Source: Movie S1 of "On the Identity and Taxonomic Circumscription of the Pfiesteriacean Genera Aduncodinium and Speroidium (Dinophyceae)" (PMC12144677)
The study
The authors re-examine small dinoflagellates formerly placed in the genus Katodinium, using microscopy and ribosomal DNA sequences to clarify names and relationships. One culture, called "Katodinium" Suma, was started from a single cell isolated from beach sand at Suma, Kobe, Japan, and kept in IMK medium with the cryptomonad Pyrenomonas helgolandi (strain SAG28.87) supplied as prey.

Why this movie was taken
It is part of the description of the living cells and their behaviour in culture. Live dinoflagellates and cryptomonads are filmed together in a single panel by light microscopy; the methods say videos of live cells were made on a compound microscope with Nomarski (DIC) optics. No stain or fluorescent marker is described for the live cells, so colours are those seen in transmitted light. Individual cells are not labelled. A 10 µm scale bar is printed at top right. No clock is printed, and the frame interval and playback speed are not stated.

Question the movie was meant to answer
How do the dinoflagellates behave towards the cryptomonad cells, and what happens to each kind of cell over time?

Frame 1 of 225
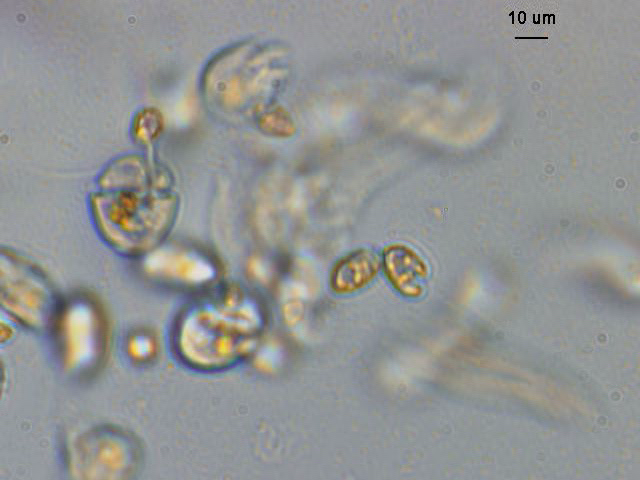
This culture pairs a predator with its prey: the dinoflagellate "Katodinium" Suma, and the photosynthetic cryptomonad *Pyrenomonas*, whose plastid makes it strongly pigmented. In related pfiesteriaceans, a swimming cell finds prey by chemical cues, attaches, and extends a peduncle, a microtubule-supported feeding tube, to suck out the prey's contents (myzocytosis). The movie asks whether this strain feeds that way, and what becomes of both partners.

Feeding is already under way. One dinoflagellate holds a cryptomonad at the tip of a slender, pale stalk, almost certainly its peduncle, which runs back through a notch in the smaller half of the cell to the girdle groove. In *Katodinium*-like cells the larger, cap-like half is usually the front, so the notch is probably the sulcus and the tube points backward. Pigmented material inside the larger half, near the girdle, is probably cryptomonad content in a food vacuole, though whether it comes from this prey or an earlier meal cannot yet be told. No pigment is obvious within the tube, so active flow is unproven.

A second dinoflagellate touches another cryptomonad, perhaps also attacking it. Two cryptomonads lying apart remain plump and fully pigmented, a useful reference for intact prey. Streaked outlines elsewhere suggest other cells swimming fast.

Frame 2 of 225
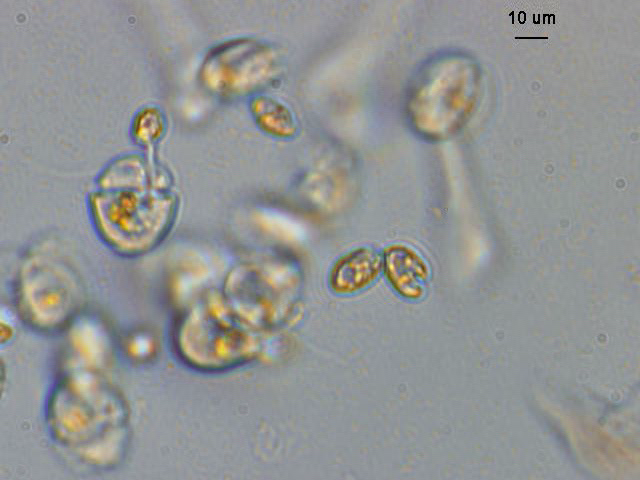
The dinoflagellates are behaving in two ways: one stays anchored to its prey while others keep swimming. The feeding cell holds its place, with the same straight peduncle and a cryptomonad still full of pigment. Its food-vacuole material has not measurably grown, so one frame is too short to show transfer. A cell parked this steadily among moving neighbours has probably stopped or greatly reduced its swimming.

The free swimmers have rearranged completely, and some are smeared within a single exposure, as expected of fast flagellar swimming. One now presses against the dinoflagellate that has stayed put below the feeder. That could be attraction to leaking prey material, as in other pfiesteriaceans, or simply a chance collision.

The possible second attack looks less certain: that cryptomonad now lies just clear of the dinoflagellate, which has turned or been replaced by another, and no peduncle is resolved between them. The prey is still pigmented, as is the untouched pair.

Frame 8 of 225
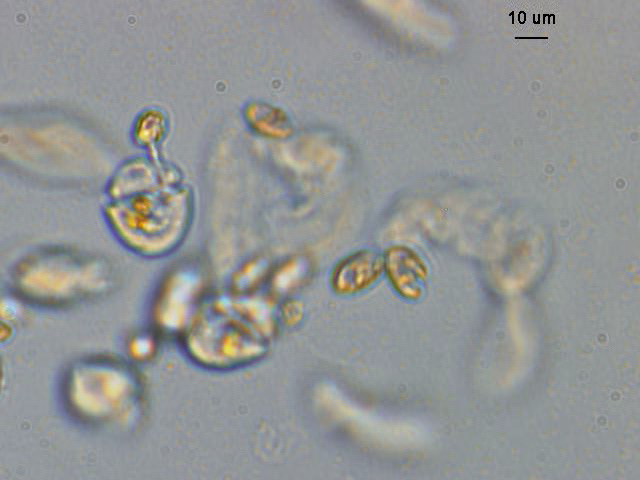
The feeding dinoflagellate stays tethered while its body swings sideways about the prey. The cryptomonad hardly moves, and the once-straight peduncle now runs obliquely, so the tube is flexible yet strong enough to hold the pair together. The swing comes as a swimmer passes close beside it, so a nudge, water currents or the feeder's own flagella could be responsible. Neither the prey nor the food-vacuole pigment has clearly changed, so transfer is still unproven.

Swimmers keep crowding around the parked dinoflagellate below, one replacing another. This repeated gathering favours attraction over a single chance collision, probably to leaking prey material. A small, pale body that persists beside that cell could be a drained cryptomonad, but its origin was not seen.

Elsewhere, swimmers pass over or brush the intact pair and the lone cryptomonad, then move on. All three stay pigmented, so close approach alone does not commit a dinoflagellate to feeding, and the earlier "second attack" was probably such a passing encounter.

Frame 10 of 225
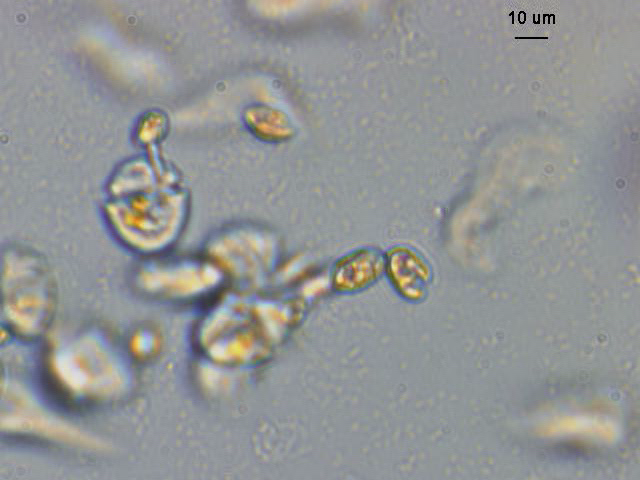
The parked dinoflagellate is now the centre of a denser crowd, while the feeder above keeps its hold. One swimmer beside the parked cell seems to turn in place, from upright through oblique to nearly flat, staying within a cell's width instead of darting off, and others press in above and below. Slow turning and repeated contact at one spot suggest local searching, probably guided by dissolved prey material, although crowding alone could also trap cells here. The parked cell itself shifts and tilts by a few micrometres, perhaps pushed by its neighbours. The small pale body beside it does not follow that shift, and no peduncle is visible, so the two may simply lie next to each other.

The feeder's peduncle remains oblique and attached, so the new angle persists after the earlier swimmer has gone. Its prey and food-vacuole pigment show no dependable change. Small, blurred cells pass up to the intact cryptomonad pair, which stays pigmented and in place; whether these are dinoflagellates or swimming cryptomonads is unclear.

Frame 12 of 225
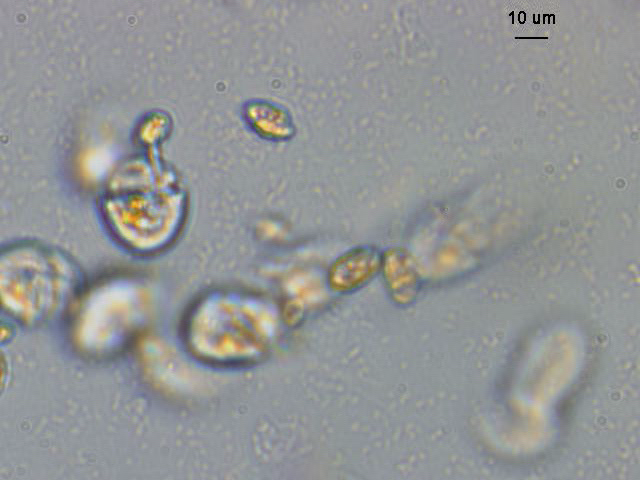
The crowd around the parked dinoflagellate is thinning: the flat swimmer and the one above it have left, while other dinoflagellates cross just to one side. The cells therefore visit briefly and do not aggregate stably, as expected if each searches, finds no usable prey surface and swims off. Any attractant here is probably weak or patchy, and chance traffic remains possible. The parked cell has shifted back and turned to show a more even oval outline, while the small pale body keeps a fixed place in the field. It does not move with the dinoflagellate, so contact is more likely than a physical link, and no peduncle is resolved.

At the intact pair, a fast swimmer has run up against the outer cryptomonad, which has pivoted upright and tipped slightly out of focus. It still holds its pigment, so this looks like a mechanical knock, with no sign yet of capture.

The feeder ignores a swimmer passing its prey; the peduncle stays attached at the same angle, and neither prey nor food-vacuole pigment has measurably changed.

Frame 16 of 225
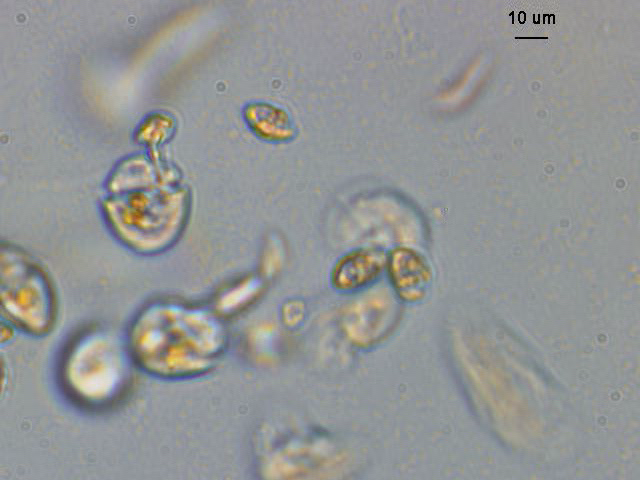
The parked dinoflagellate has moved about 15 µm away from the small pale body, which stays where it was. The two are therefore not linked, and the pale body is probably separate, perhaps a drained cryptomonad or other remnant. Because the dinoflagellate also turns while neighbours press against it, the shift could be a shove or weak swimming. A bright, narrow body now extends from its side and keeps pace with it for several frames. It is much thicker than the feeder's peduncle, so it may be a defocused cryptomonad or another small cell in contact; capture is unproven.

The knocked cryptomonad has pivoted again and come back into focus, fully pigmented. Dinoflagellates pass above and below this pair, yet neither cryptomonad is visibly tethered, so repeated contact is still not leading to feeding.

The original feeder keeps its grip, with no dependable change in prey volume or food-vacuole pigment, suggesting that ingestion is slow compared with this traffic.

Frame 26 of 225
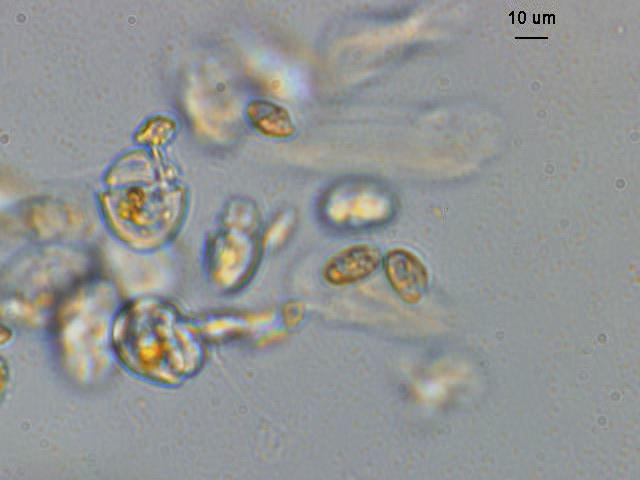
The parked dinoflagellate now looks like a second feeder. It has rolled to show its girdle groove, with the smaller half turned toward the narrow body, the same orientation the first feeder takes toward its prey. The narrow body, about 13 µm long and probably a defocused cryptomonad, stays joined to the smaller half by a thinner neck through the whole interval, while neighbours jostle the cell and the dinoflagellate shifts about 5 µm. That constancy favours capture on a short peduncle over chance contact. Beyond it lie two other objects, a blurred refractile body and the small pale body. At first they lie clearly apart from the narrow one; as the narrow body swings round, all three come into line and look like one band. The apparent bridge is therefore overlap, with no sign that the prey is being stretched. A fine thread trailing from the feeder's lower side is probably its longitudinal flagellum.

Another dinoflagellate has lingered and turned beside the intact cryptomonad pair without a visible tether, probably searching.

The first feeder remains attached. Its prey now shows a longer, more angular outline, but the pigmented area has not changed, so the cryptomonad has probably turned broadside.

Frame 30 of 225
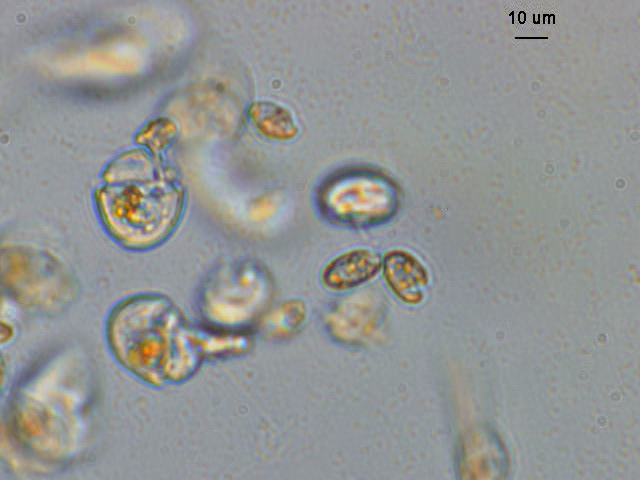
The second feeder keeps hold of its prey although a visitor pushes it aside. As the visiting dinoflagellate comes down onto the narrow body, that body pivots about its neck, away from the blurred refractile body and the small pale one, which hardly move. Open medium now separates them, so the neighbours were only lying in line. The prey keeps its length and its join to the smaller half, as expected of a cryptomonad held on a short, flexible peduncle; a broad, stiff peduncle without prey is less likely.

That visitor travelled about 15 µm with its larger half leading, then turned almost end-on, which supports the larger half being the front and fits close-range searching.

The dinoflagellate beside the intact pair is still lingering, and a faint thread now seems to run from it toward them. It could be a flagellum or a capture filament, as some pfiesteriaceans use before feeding. The pair keeps its pigment.

The first feeder remains attached, without measurable transfer.

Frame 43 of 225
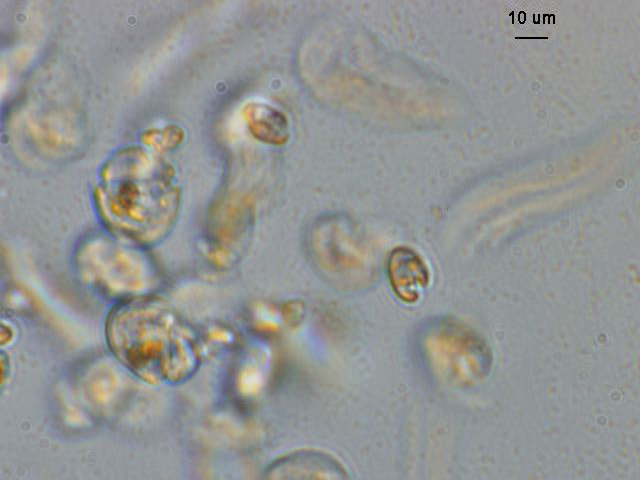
The lingering dinoflagellate appears to have captured one of the intact pair. The tethered cryptomonad pivots to line up with the thread, separates from its neighbour, then trails the dinoflagellate for about 20 µm, with the two cells staying some 22–28 µm apart, before both are lost among other cells. Such towing favours a capture filament over a flagellum and fits the slow turning as pre-attack searching. The neighbour stays put and pigmented, so a passing current is unlikely to have moved both.

The first feeder now gives the earliest sign of ingestion. Its prey, previously one angular body, pinches into two lobes and stays so for several frames, and the peduncle, pale until now, thickens and takes on pigment near the prey. The prey's pigmented area has hardly fallen yet, so the cell is probably deforming as its contents start to move; rotation could add to the lobed look, and food-vacuole growth remains unclear.

The second feeder's prey now appears shorter, about 7 µm compared with 13 µm earlier, while still attached. It may be draining, or tilting toward the viewer. A gap keeps it apart from the pale body whenever crowding visitors allow a view.

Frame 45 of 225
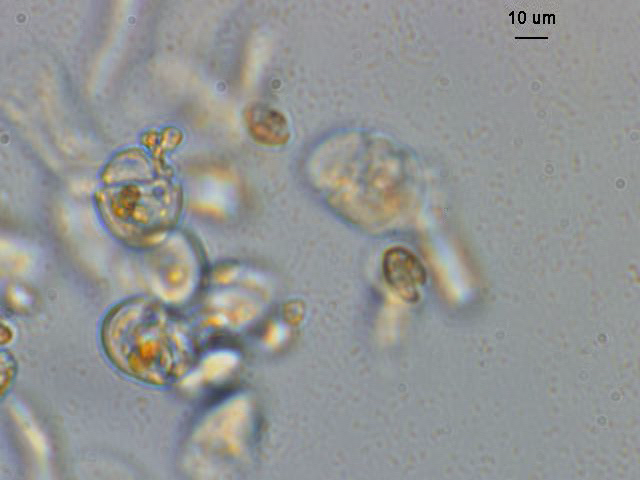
The first feeder is now visibly drawing its prey in. Pigmented lumps lie along the tube between the cryptomonad and the notch in the smaller half, where the peduncle at first looked pale and empty, and they persist into the current frame. The prey is reduced to a few small lobes, and its pigmented area has fallen by about a quarter, to some 48 µm². Together these support myzocytosis: the cryptomonad's cytoplasm and plastid are probably breaking into packets that are sucked through a tube wide enough to bulge around each one. The feeder has also come into sharper focus, so some lumps may have been present earlier, and a twisted prey remnant lying over the tube could look similar. The food-vacuole pigment near the girdle is crisper but not demonstrably larger, so its source remains unsettled.

Swimmers now cover the second feeder's prey, so its progress cannot be followed. The two untethered cryptomonads stay plump and pigmented despite dinoflagellates passing close by, so the collapse is specific to the tethered prey.

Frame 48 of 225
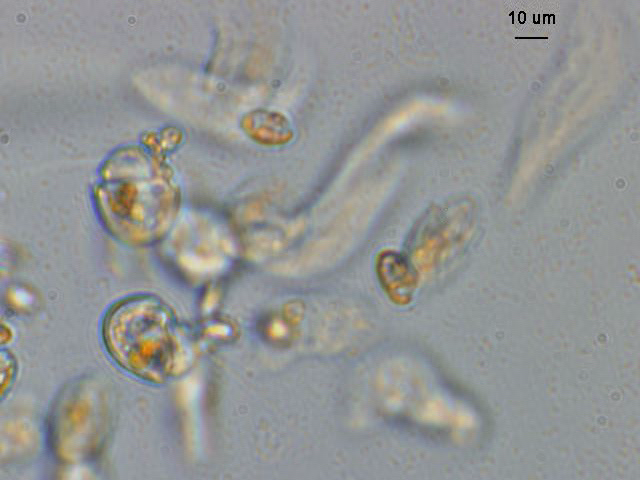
The second feeder holds a shortened prey. As the crowd clears, its smaller half joins a refractile, rounded body roughly 8 µm long through a narrow neck, and several micrometres of open medium separate that body from the pale one. The knob is probably a partly drained cryptomonad on a short peduncle; it looks bright and weakly pigmented, partly because it lies out of focus, and a swollen peduncle tip is possible. By the current frame a visitor hovers close by, and a slim pigmented body lies between it and the knob. This body has its own outline, so it is probably a separate, narrow cryptomonad that the visitor has met beside the feeder, with no peduncle resolved.

The first feeder still holds its lobed prey, with lumps remaining in the tube. They show no clear advance, so transport is slow or intermittent over this interval.

A swimmer appears to work its way around an untethered cryptomonad and linger there, as if probing it. The cryptomonad tilts slightly but keeps its pigment, with no peduncle visible.

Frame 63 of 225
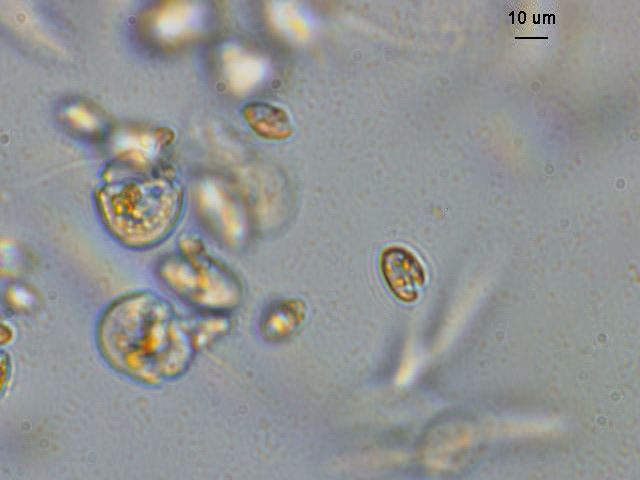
The first feeder is finishing its prey. The cluster of pigmented lobes outside it has shrunk to one small knob on a short stalk, and the lumps between knob and notch have become fewer, as expected if packets of cytoplasm and plastid are entering the cell. The larger half still holds compact pigment near the girdle and many refractile granules. No net vacuole growth is measurable, perhaps because the contents are out of focus or being rearranged.

Other swimmers gather on and beside its smaller half, and a bright, refractile cell overlies that half for much of the interval, consistent with attraction to leaking prey material.

Between the feeders, the narrow pigmented cryptomonad comes free of the visitor and the second feeder's knob, and lies alone for a few frames. A dinoflagellate then joins it and appears to move it about 14 µm. That could be the start of an attack or a simple push, since no peduncle is resolved.

The second feeder keeps its irregular knob, clearly separate from the pale body. Both untethered cryptomonads remain plump and pigmented; the swimmer probing one has left without capturing it.

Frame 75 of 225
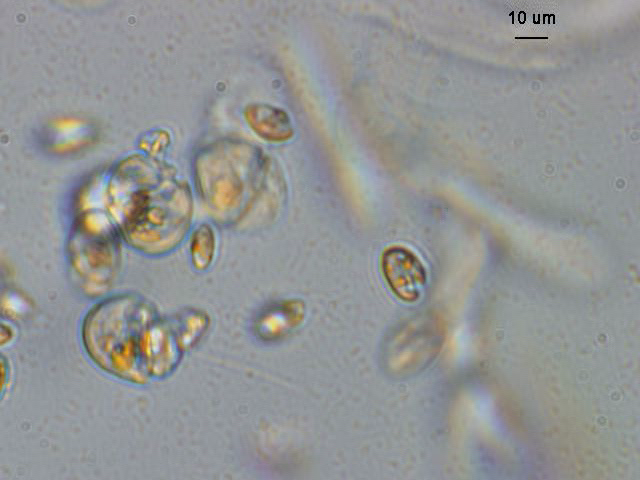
The first feeder has nearly emptied its prey: the knob on the short stalk, still pigmented at the start, is now a small, pale, irregular remnant, as expected once plastid material has been drawn out. A swimmer overlapping it earlier may have exaggerated its colour. The feeder has rolled, bringing a dark, granular mass into view near the girdle. This is probably packed plastid material, but rotation prevents any claim of vacuole growth.

The refractile dinoflagellate that lay over the feeder's smaller half slides down to its flank and stays pressed there. It does not swim off like most visitors, so it may be held by something the feeder or its prey releases, or by a contact that is not resolved.

The narrow cryptomonad between the feeders now shows a smooth, whole oval about 14 µm long. Dinoflagellates touch it repeatedly and leave it in place, still pigmented.

The second feeder has shifted about 5 µm and its knob moved with it, while the pale body stayed put; that supports real attachment to the knob alone.

A visitor turning beside the first feeder carries its own compact pigmented inclusion, suggesting that it has fed already.

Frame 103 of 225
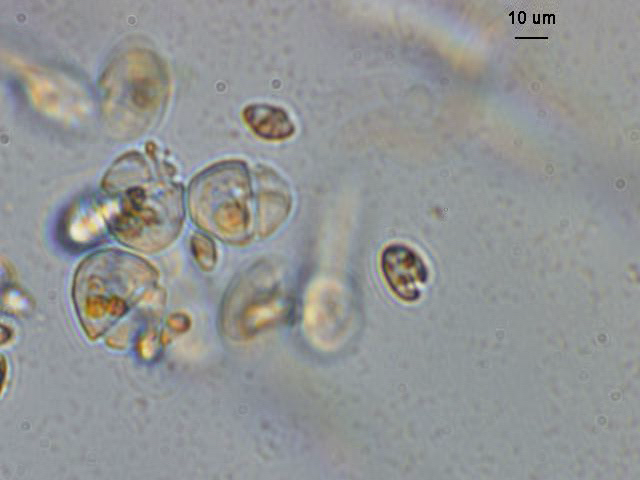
The second feeder now shows the clearest sign that it too is emptying a cryptomonad. Its knob resolves into one pigmented globule about 6 µm across with a smaller bead between it and the smaller half, much as the first feeder's prey looked while being drawn in. The dinoflagellate's body rolls and shifts roughly 10 µm toward the first feeder while the globule stays close to where it was, again a flexible tether. A brighter, defocused body overlapping the smaller half does not move at all, so it is probably a separate cell lying behind. Two or three pigmented globules stand out in the feeder's larger half beside the girdle, probably food vacuoles; a focus change helps reveal them, so growth is unproven.

The first feeder's remnant thins to a row of tiny beads with one pigmented speck at the end, as expected near the end of a meal. The refractile dinoflagellate stays pressed to its flank throughout.

The visitor carrying an inclusion keeps turning, then settles between the first feeder and the narrow cryptomonad, which now looks angular. It may be squeezed or attacked, but no peduncle is visible. The two untethered cryptomonads stay plump.

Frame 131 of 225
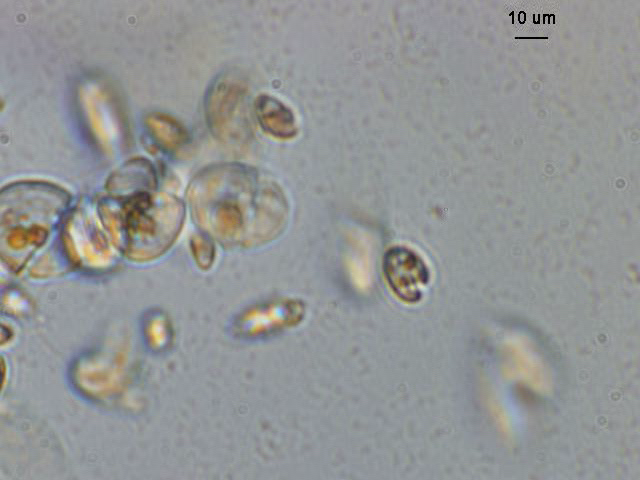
The second feeder is near the end of its meal and still holds what is left. A single pigmented globule, about 5 µm across, stays joined to its smaller half with its small bead while the cell rolls and moves roughly 15 µm past the first feeder. The bright body that overlapped it is left behind and lies free. The feeder then shifts farther away, and the refractile dinoflagellate on the first feeder's flank covers the contact site, so swallowing or release is unseen. The globules in its larger half persist without measurable growth, perhaps because the prey's contents had mostly been transferred earlier. The refractile dinoflagellate itself stays against the first feeder even as the second feeder squeezes past.

The first feeder keeps its beaded remnant and dark food-vacuole mass. A plump pigmented cell, probably a cryptomonad, comes up to touch the remnant, then tips out of focus; whether it swam there or was towed is unclear.

The visitor briefly turns end-on and returns, leaving the narrow cryptomonad pigmented and unchanged, which weakens my suggestion of an attack. Both untethered cryptomonads remain intact.

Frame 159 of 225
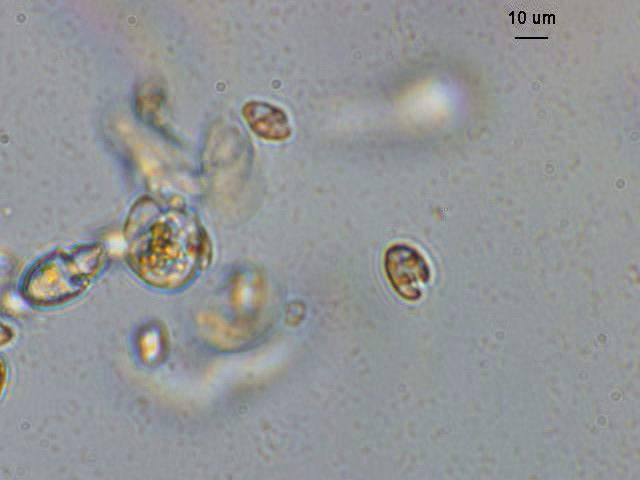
The first feeder is still processing its meal, and its beaded, nearly colourless prey remnant persists for most of the interval. Near the end the cell shifts about 7 µm and turns within a few frames, sliding against the narrow cryptomonad, which stays put. Its pigment mass now resolves into many small globules among refractile granules, probably plastid material divided among food vacuoles. The turn and focus could reveal this texture without any new digestion. Only a small knob remains visible at its smaller half; another dinoflagellate crowds that side, so swallowing or detachment is unproven.

The refractile cell on the feeder's flank comes into focus as a dinoflagellate with a little pigment inside and its smaller half pointed at the feeder. When the feeder pulls away, a short, pale strand resolves across the gap between them, perhaps a peduncle.

The second feeder leaves the field with a beaded remnant apparently still attached, so the end of its meal goes unseen.

The plump cell that touched the first feeder's remnant backs away, and it and a similar pigmented cell reposition without visible tethers, which favours swimming cryptomonads over towed prey. The two stationary cryptomonads remain intact.

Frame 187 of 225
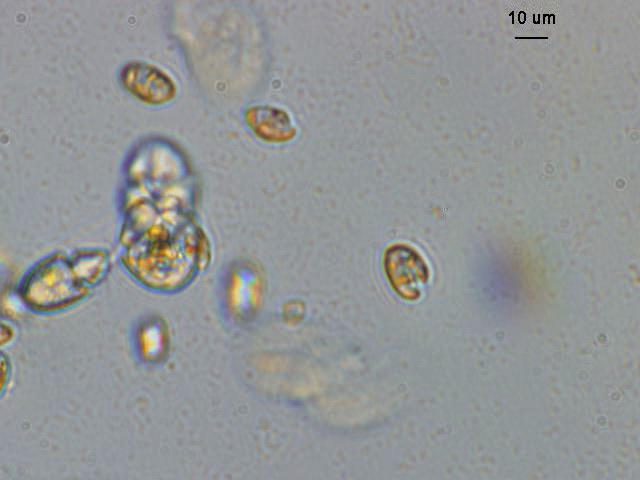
The first feeder seems to be holding still and digesting, while its nearly spent prey remnant still draws visitors. The small knob and a few beads at its smaller half stay visible until a swimmer covers them, so the remnant was not swallowed or dropped in the previous interval. One or two dinoflagellates press in there; the last turns from flat to upright in contact with it, probably probing for leftovers. The globular pigment inside the feeder keeps its extent and colour, so digestion is slow on this timescale.

The refractile dinoflagellate alongside keeps its smaller half aimed at the feeder, and the short, pale strand still bridges them. The strand fades as that cell rolls, then reappears in the same place. It could be a peduncle seeking the remnant, or even the feeder itself, but a flagellum or simple contact is possible.

One swimming cryptomonad turns from end-on to side-on, fully pigmented. The narrow, pair-derived and lone cryptomonads also remain intact, so killing stays limited to cells that are caught.

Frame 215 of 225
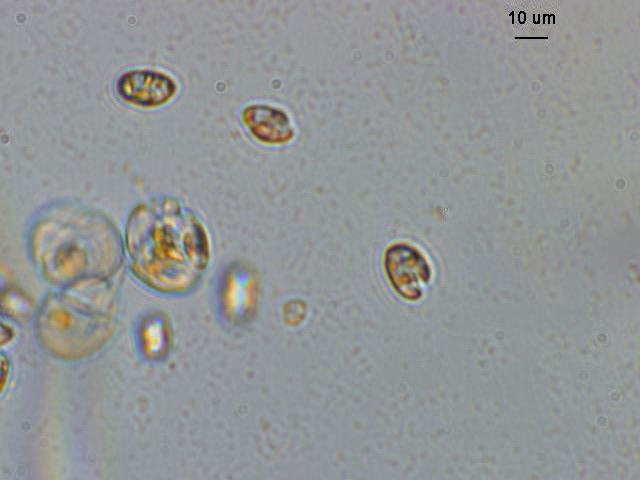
The first feeder remains in a quiet, post-feeding state. As visitors uncover its smaller half, a knob and a separate thin, slightly beaded strand, roughly 10 µm long, come into view there. Both survive two further contacts by defocused dinoflagellates, so these visitors probe briefly without stripping the remnant away. The strand is probably spent prey material or an extended peduncle, with a flagellum less likely because it stays nearly still. Food-vacuole pigment remains extensive; its more compact look now may reflect a slight roll.

The refractile neighbour holds its smaller half toward the feeder for the whole interval. Near the end it tilts and dims as it leaves focus, showing a compact pigmented inclusion, probably from an earlier meal, while a second, pale dinoflagellate with its own inclusion moves in beside it. The neighbour's straight stalk stays in view as it tilts, running from its smaller half to the feeder's side, which fits a peduncle better than chance contact. The feeder shows no collapse, so transfer is not seen.

A swimmer brushes one cryptomonad, which tilts but keeps its pigment; the other unattached cryptomonads also remain intact.

